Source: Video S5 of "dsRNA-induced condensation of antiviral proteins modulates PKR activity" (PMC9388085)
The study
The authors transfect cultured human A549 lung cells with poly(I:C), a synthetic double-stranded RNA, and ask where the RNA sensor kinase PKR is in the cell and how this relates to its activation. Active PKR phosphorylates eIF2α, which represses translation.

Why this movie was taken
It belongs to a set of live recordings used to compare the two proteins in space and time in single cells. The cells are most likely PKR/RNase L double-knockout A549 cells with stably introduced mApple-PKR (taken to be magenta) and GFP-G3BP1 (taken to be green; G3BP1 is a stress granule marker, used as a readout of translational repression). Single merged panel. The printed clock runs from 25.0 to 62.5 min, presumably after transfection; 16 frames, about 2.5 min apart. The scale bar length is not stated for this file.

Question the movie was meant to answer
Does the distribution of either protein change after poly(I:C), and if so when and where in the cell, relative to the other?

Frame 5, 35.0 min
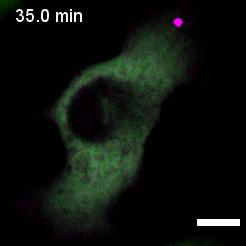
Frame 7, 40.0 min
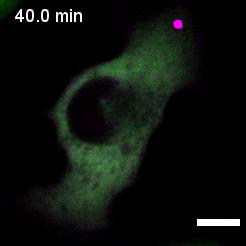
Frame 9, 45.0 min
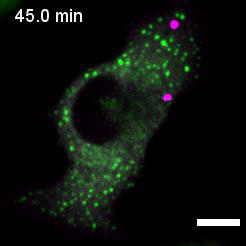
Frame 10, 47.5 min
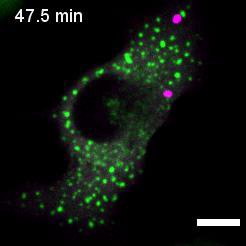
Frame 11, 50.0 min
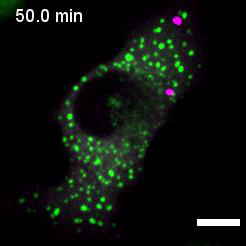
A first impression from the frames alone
Abrupt, polarised start of stress granules in the arm that already holds the PKR focus. Seen: no granules at 40 min. By 42.5 min many fill one arm, distinct toward its tip and finer toward the nucleus, while the opposite arm is still diffuse. By 45 min nearly the whole cell responds. The focus had stood in that arm since 32.5 min. Known: stress granules are a downstream readout of phosphorylated eIF2α. Inference: one half of a cell crossing the threshold within a frame after a 10 min wait suggests a switch-like step with a spatial bias, such as a local kinase source or a local difference in phosphatase, mRNA or thickness. If it is a signal gradient, it must be shallow or fast enough to cover about five scale bars within one or two frames.

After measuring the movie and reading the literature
Stress granules start beside the PKR focus
In a cell given synthetic double-stranded RNA, stress granules appear first in the arm holding the cluster of the RNA sensor PKR and reach the rest of the cell within one more frame, as the source paper itself reports for such cells.

What would settle the cause is missing: no p-eIF2α or p-PKR map at onset, no arsenite time course, and no unselected cells. The movies show where granules start, not why.

The observation itself holds. At 40 min G3BP1 is diffuse; at 42.5 min granules fill the arm that has held a PKR focus since 32.5 min; at 45 min they are everywhere. Baseline-subtracted gains by third of the cytoplasm are about +28, +8.5 and +8 in the onset frame. Granularity falls with distance (rho -0.51; 0.3% of random sites as negative), but a plain spot count is less exact (5.5-8.5% of random sites do as well): the arm is clear, its centre is not. A second focus appears in the onset frame, so the ten-minute wait is not a clean delay.

Granules start on the focus side in 5 of 6 cells and 6 of 7 onsets. Individual count tests are mostly weak; together they give p 0.003-0.038, depending on threshold. Four of the five positive cells come from movies the paper cites to illustrate the effect, so this is no frequency. sm06 shows no bias, although its focus lies near the edge. In sm07, one cell, granules dissolve, a new focus appears, and the second wave gains most near it (+32/+12/+9) and least near the old one (+2.5/+15/+35). That speaks against fixed cell shape, but the first wave is weak in the counts, and the idle old focus shows that a visible focus is not sufficient.

I infer that PKR is activated at or near a new focus and that the signal spreads from there. Fig. 1F shows phospho-PKR at a focus, and in Fig. 4H kinase-dead PKR forms foci without granules. Local entry of poly(I:C) remains a full rival. A switch-like step cannot be tested at 2.5 min sampling.

The source paper already says this: near the edge, first granules form beside the focus and then spread, citing Fig. 5C and S1-S5; it proposes p-eIF2α diffusion, admits the entry-site rival and uses Video S7 for the two-round case. The nearest other paper opened, on PKR clusters, argues that clusters limit access to substrate, so the mechanism is open.

Left over is one contrast: the far third lags the near third by 0-2.5 min in three cells but 12.5-17.5 min in sm02. One slow cell is a lead only. I score the finding low: real, repeated in selected cells, and already published.

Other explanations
(1) Site of poly(I:C) entry is the local cause and the focus only marks it: about 25%. The authors state it is not excluded, and the movies cannot separate it. (2) Fixed cell geometry, thin arms, or local mRNA/phosphatase: about 9%. Against it, corrected correlations stay negative in sm03-sm05 (-0.63, -0.44, -0.52) and in sm07, 1 cell, the starting side differs between waves; but the necessary arsenite time course is absent (Fig. 1D is one fixed time point), and brightness is only a proxy for thickness. (3) Display, compression or focus artefact: about 1%; the opposite arm is diffuse in the same frame, granules persist and grow, and the compression rings around magenta were masked. A sub-question within the main explanation: the second sm05 focus, appearing in the onset frame, may be the trigger; the timing allows it, the place fits less well.

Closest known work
PMC9388085 (opened; the source): same effect, same cell line and movie set, same interpretation and same main rival. Left as new: only the comparison of spread times between cells. PMC9086502 (opened, passages): PKR clusters after poly(I:C); eIF2α not enriched in them; p-eIF2α at the cluster periphery; disrupting clusters raises PKR autophosphorylation; no polarised SG onset in the passages read, and it argues that clusters limit substrate access. PMC11234502 (not opened; title and opening only).

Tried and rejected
Repeated-frame, display and compression artefact. Brightness and edge distance as full cause. Old sm07 focus as the wave-2 source (rho +0.39; gain rises with distance). Dropped: the granularity map for sm02, since the frame before already correlated with distance (-0.54); sm02 rests on counts and images. Dropped: reading sm07 as decisive, as wave 1 is weak at two of three thresholds and wave 2 gives p 0.005, 0.17, 0.13. Narrowed: the sm02 lag of 15-25 min in my first report, now 12.5-17.5 min by half-maximum. Literature searches found only the source and the PKR clustering paper.

